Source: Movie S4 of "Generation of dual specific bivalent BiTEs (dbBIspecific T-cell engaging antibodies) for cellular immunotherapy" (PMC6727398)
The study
The authors chemically join two whole antibodies, one against CD3 on T cells and one against the tumour antigen CEA, into a single molecule called a dbBiTE. They coat activated T cells with it and test how these cells act on tumour cells in culture and in mice.

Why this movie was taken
It is part of the culture tests of coated T cells on CEA-bearing targets. Activated human T cells coated with dbBiTE (1 µg per 10 million cells) are filmed together with MDA-MB-231 human breast carcinoma cells that express CEA. A companion movie uses MDA-MB-231 control cells. It is a single-panel time lapse that looks like transmitted light; no fluorescent marker is mentioned. The imaging method, T cell to target ratio, frame interval, total duration and scale are not given, and no clock or scale bar is visible in the first and last frames. Nothing in the frames labels which cells are T cells and which are tumour cells.

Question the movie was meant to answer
How do dbBiTE-coated T cells and CEA-expressing tumour cells behave over time when kept together, and does the state of the tumour cells change?

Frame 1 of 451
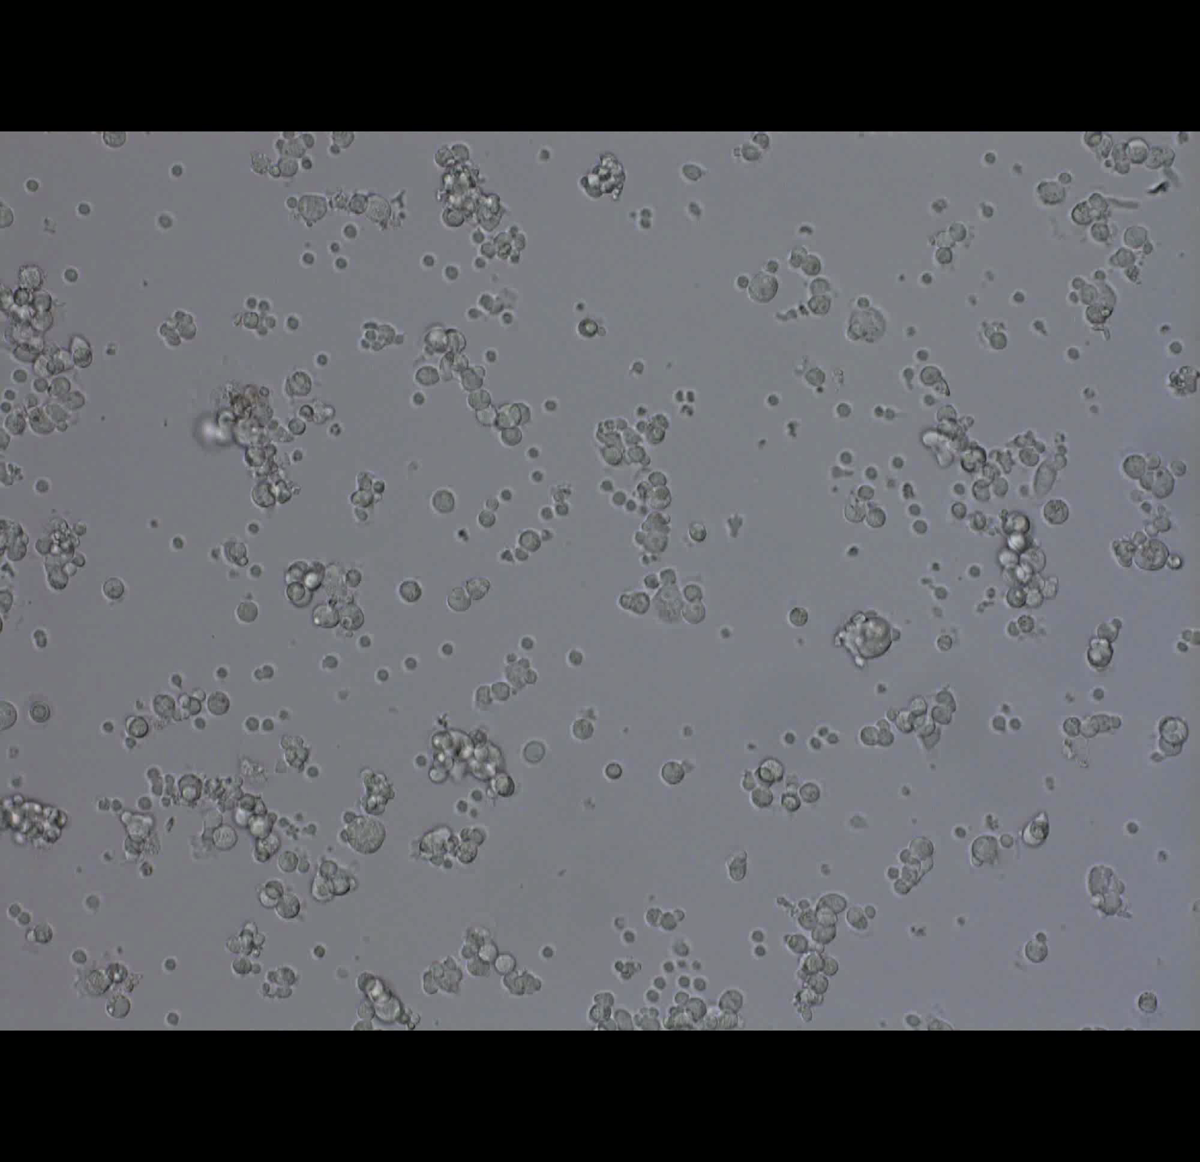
This culture pairs activated human T cells with MDA-MB-231 breast carcinoma cells that carry CEA. The T cells are coated with dbBiTE, whose anti-CD3 arms hold the T-cell receptor complex while its anti-CEA arms remain free to grip a tumour cell. Contact should therefore cross-link CD3 at the interface and trigger the T cell without its receptor having to recognise peptide–MHC. From other work, such a T cell builds a synapse and releases perforin and granzymes, and the target blebs and dies over minutes to hours. The movie asks whether coated T cells find, hold and damage these targets.

Nothing labels the cells, so I go by size: the small, round, dark cells are probably T cells, and the larger, paler, granular ones mostly tumour cells. Nearly all the large cells are still rounded, whereas settled MDA-MB-231 cells normally spread into spindles, so they were probably plated recently, though stress could also round them. Many small cells are still single, while others already touch large cells or sit in mixed clumps. That fits early engagement, but chance settling or tumour-cell clumping would look similar. A few ragged, grainy bodies may be dying cells or debris already present; one frame cannot show killing.

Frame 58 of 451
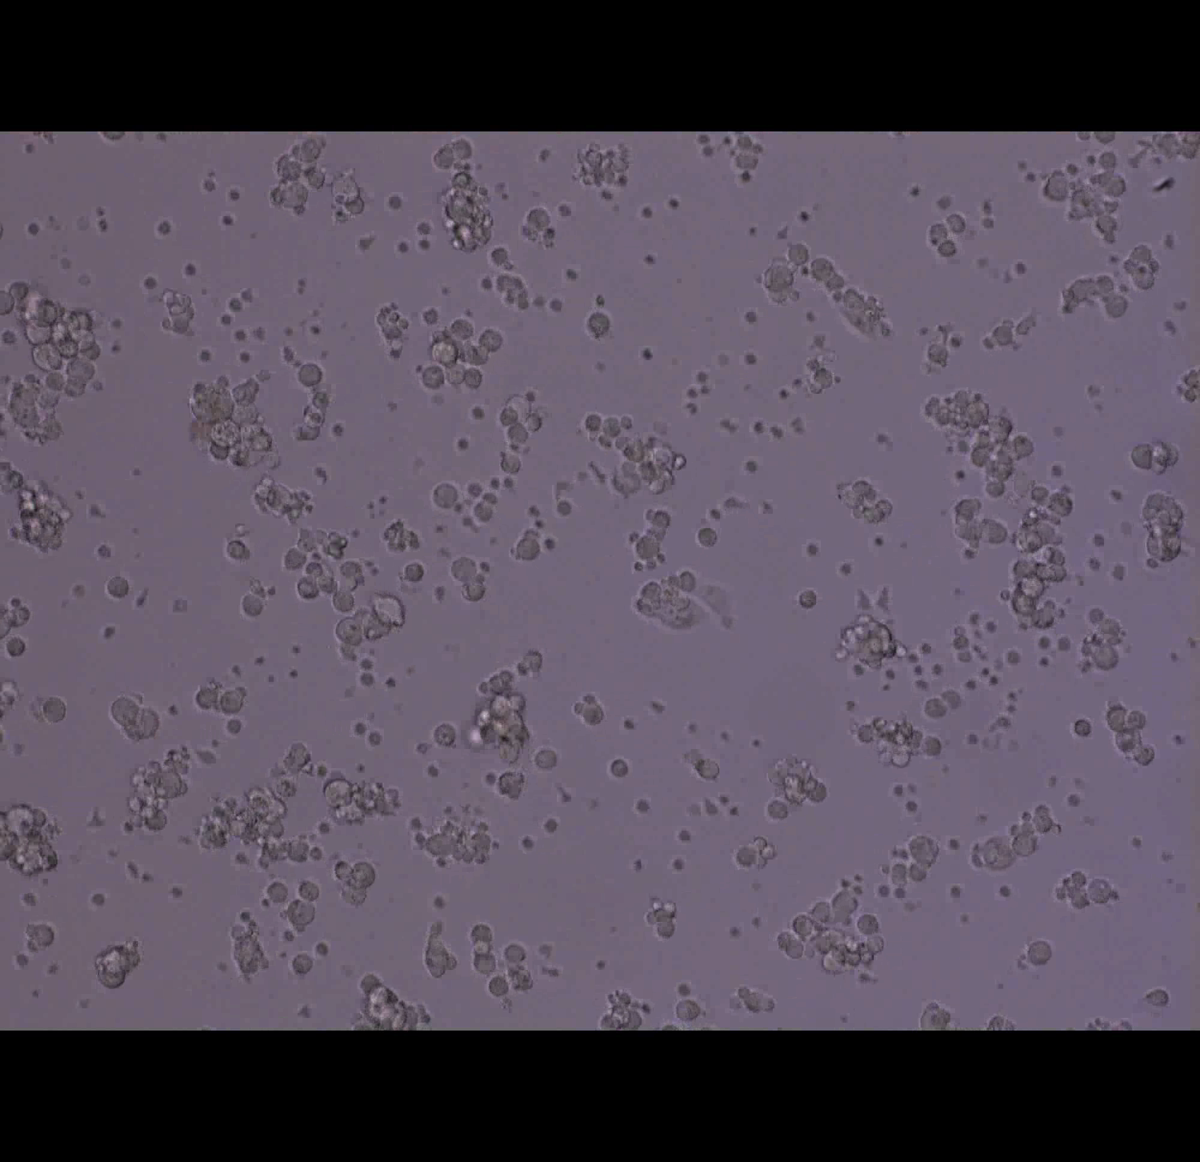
The small cells, presumably T cells, are now crawling and pulling the mixed clumps into new arrangements. Some have changed from round to wedge-shaped or elongated, as polarised, migrating T cells do. Several loose chains have gathered into compact clusters, while isolated rounded cells have hardly moved, so active motility and adhesion explain this better than drift in the medium. CEA–CD3 bridging could stabilise these contacts, but activated T cells also cluster with each other through LFA-1 and ICAM-1.

A few large cells are attaching: one in mid-field has put out a thin, flat lamella although small cells sit on it, so that probable tumour cell still has a working cytoskeleton. Another large cell looked smooth and round partway through, then became knobbly as small cells collected around it. Attached T cells, blebbing or both could produce that surface. Most single large cells remain round and intact, so engagement is plausible but widespread killing is not evident.

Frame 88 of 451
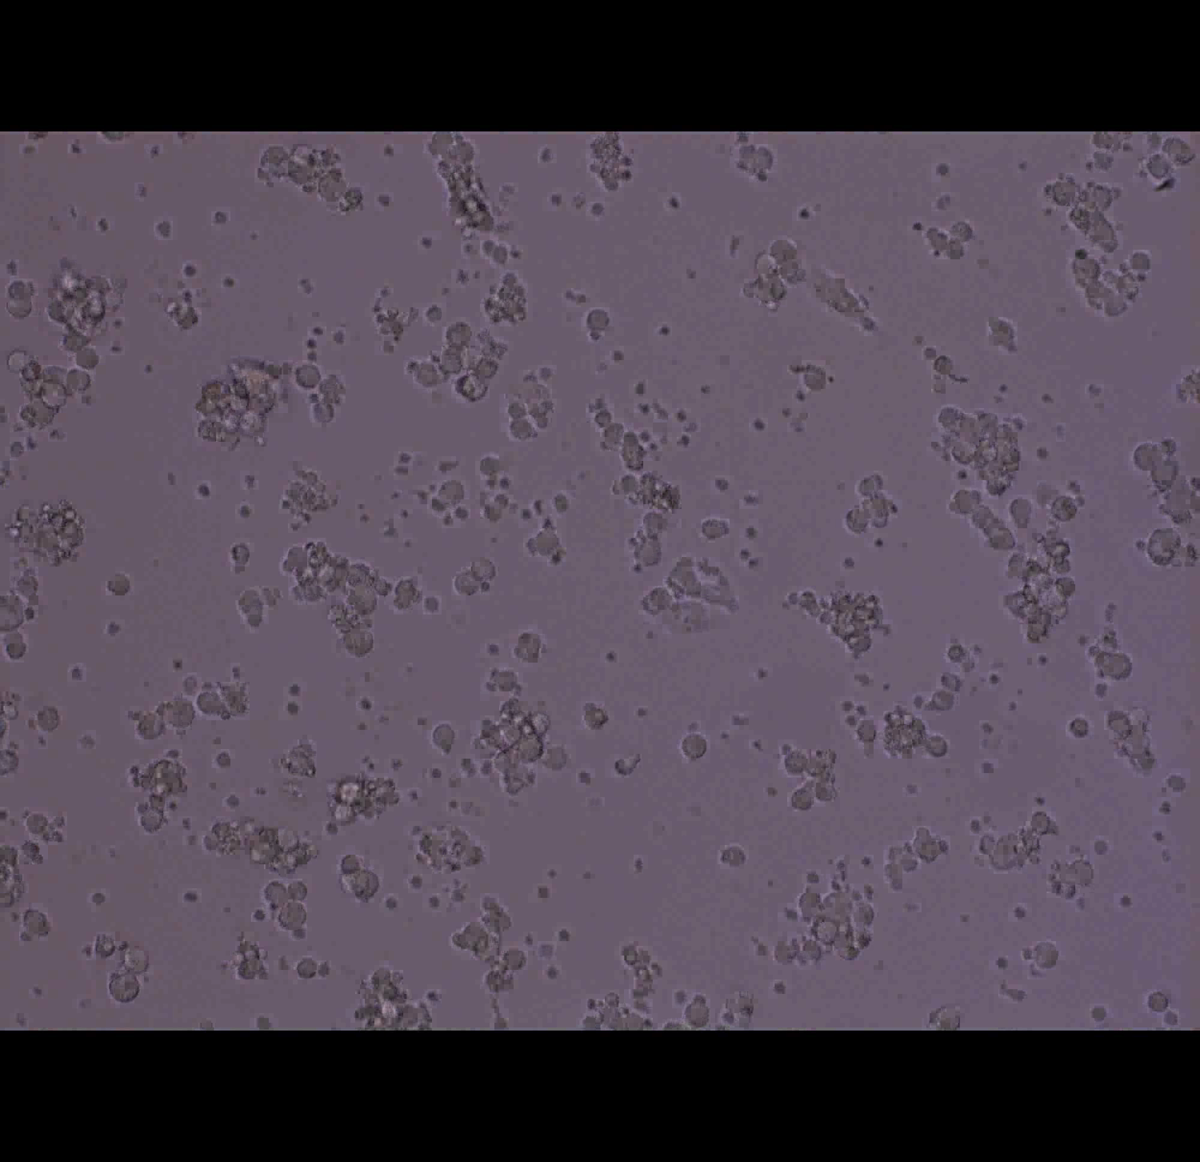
The culture is consolidating into fewer, tighter mixed clumps, probably because motile T cells bridge and tug on their neighbours. Left of centre, separate groups stayed apart for most of the interval and then joined into one chain. The larger clump above them drew its loose cells into a dense mass. Small single cells have also thinned out beside some right-hand clumps, which fits recruitment, although they may simply have crawled away.

Some large cells within these groups change surface repeatedly. One became smooth and balloon-like, then knobbly, and later showed a clear, rounded outline before its group joined the chain. Membrane blistering after perforin attack is possible, but cells rolling or shifting in focus could look similar, so I would not call it lysis. The mid-field lamella persists, and a spindle-shaped cell now stands clear of its former neighbours, so some probable tumour cells remain attached and spread despite nearby small cells.

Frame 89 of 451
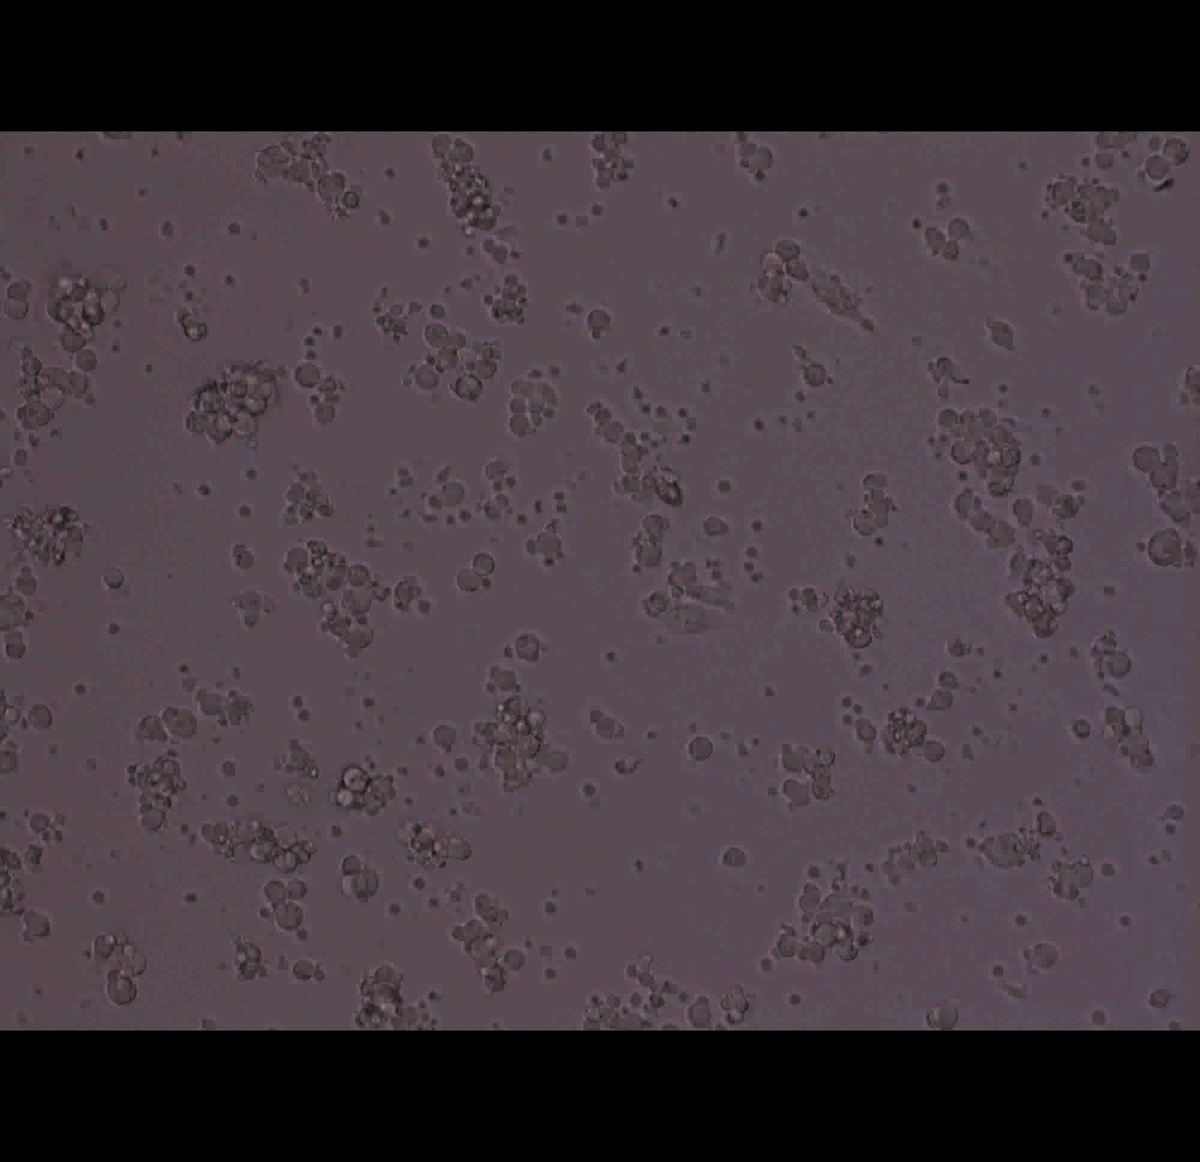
The contacts holding these clumps together are still dynamic: small cells, presumably T cells, let go and reposition as well as gather. Beside the dense clump right of centre, a trailing group of small cells that had touched it now sits apart, and a rounded cell at the edge of a lower-right cluster shows a narrow gap from it. Isolated large cells barely move meanwhile, so local crawling or tugging explains this better than drift. The image dims, but cells shift no further in this step than in most others, so this is the ordinary pace of remodelling rather than a burst of motility. It tempers my earlier picture of steady consolidation.

In one lower-left clump, a pair of rounded cells with dark rims persists from the frames just before, one now more sharply outlined. Swelling of damaged targets is possible, but the change in contrast alone could sharpen that outline. The mid-field lamella and most large cells persist, so there is no clear new killing.

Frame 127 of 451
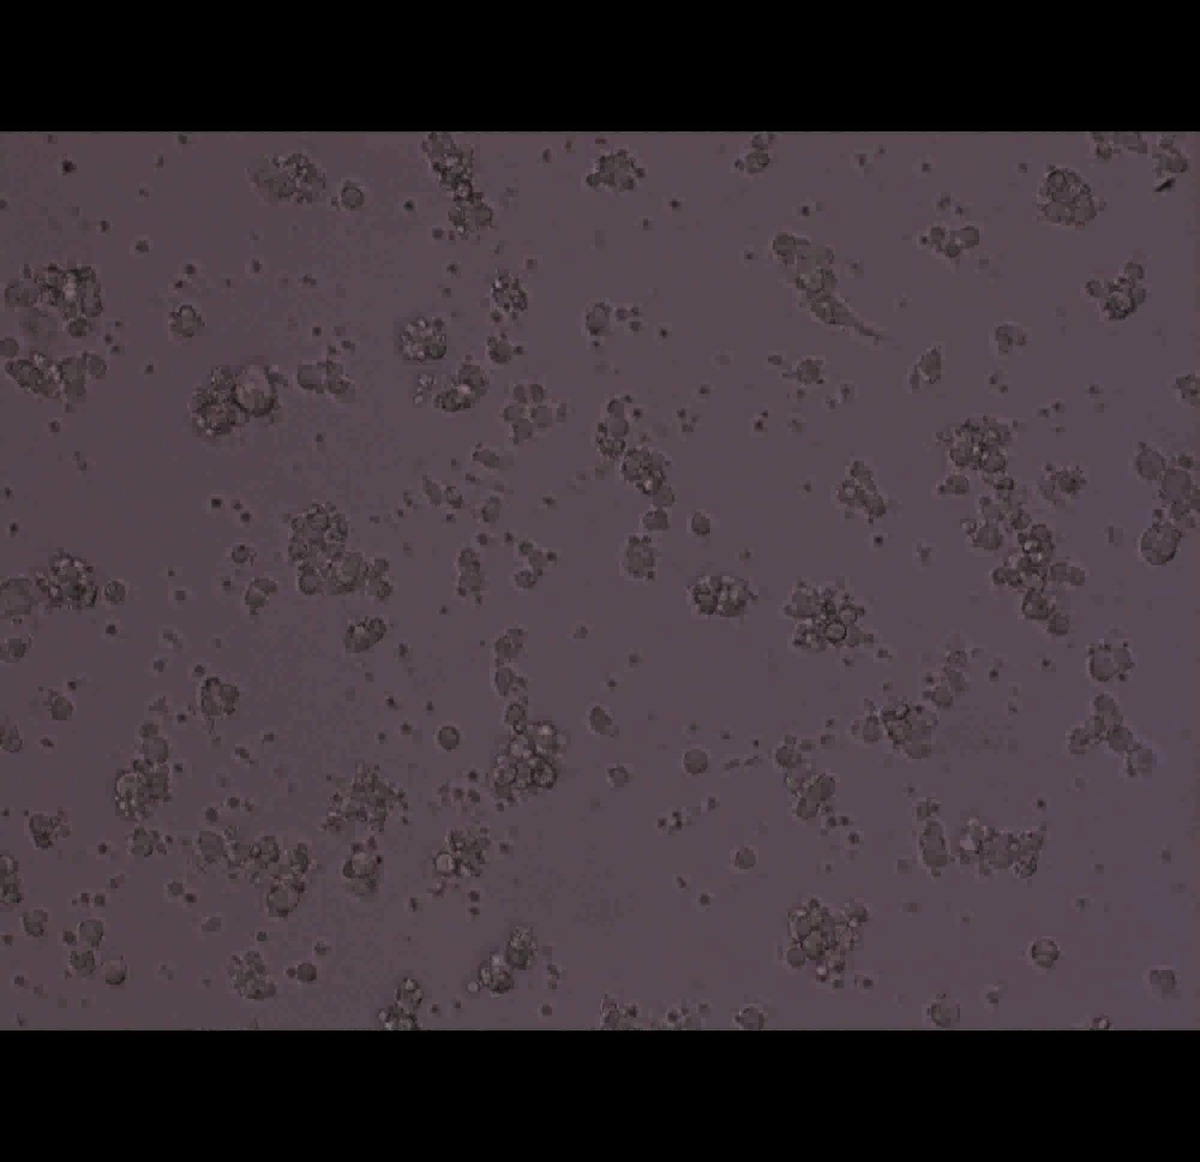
Some large cells that coated T cells are touching, probably tumour cells, now show lasting changes, the best hint so far of target injury. The spread mid-field cell lost its flat lamella early in the interval, and a compact, knobbly cluster now sits in its place. That means its adhesion and actin-supported spreading failed, or it was pulled up; caspase activity after granzyme delivery could do this, but ordinary detachment could too.

In the dense upper-left clump, one cell became a large, smooth balloon and stayed that way, so a passing focus change is less likely than before. Perforin damage that lets water in would explain it, though no rupture is visible. The clear-rimmed cell in the lower-left clump soon disappeared into a ragged, grainy mass, either broken up or covered by small cells.

Injury is not uniform: isolated large cells remain round and intact, and the upper-right spindle cell still extends a long tail despite its contacts. This pattern suits contact-dependent attack but does not prove it.

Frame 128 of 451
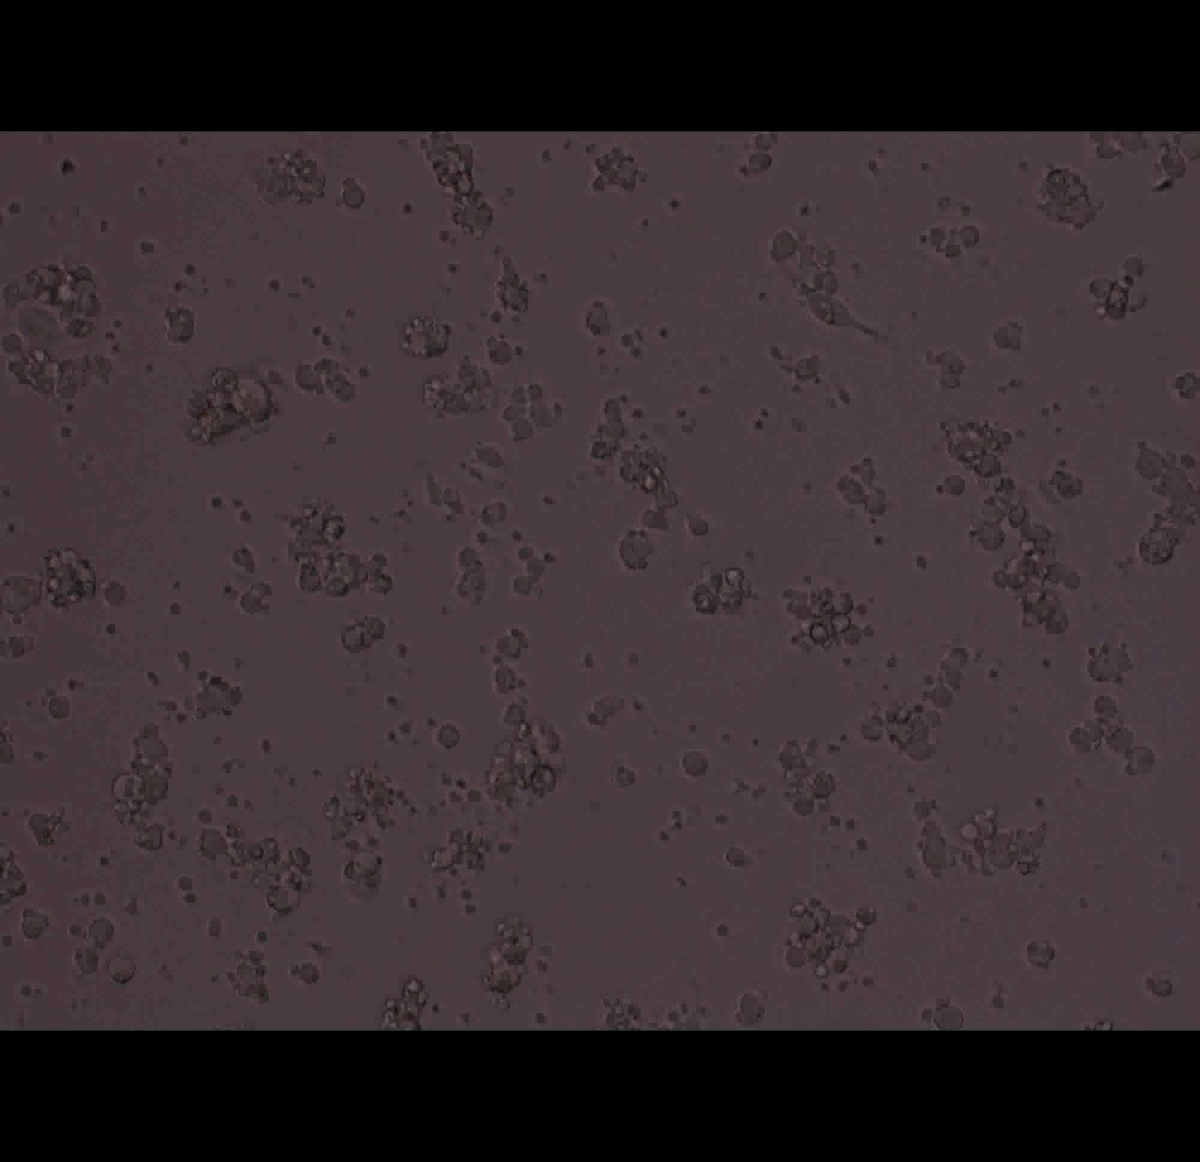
The mixed clumps are still being reworked by their own cells, with no clear new death. Just right of centre, a compact cluster has loosened into separate rounded cells, while the two groups at the far left have drawn closer around a large pale cell. Many isolated small and large cells keep their places, so local crawling and tugging explain this better than a jolt to the culture. The image dims again, but cells move no further in this step than in others, so the remodelling continues at its usual pace.

The ballooned cell in the upper-left clump persists without visible rupture. If perforin injured it, its membrane has not obviously given way. Clear rims appear on some clustered cells but fade in the large lower-centre clump, so a rim alone is weak evidence of injury.

The upper-right spindle cell stands out more clearly from the small cells around it and keeps its tail. This probable tumour cell therefore still has adhesion and an organised cytoskeleton, despite its contacts.

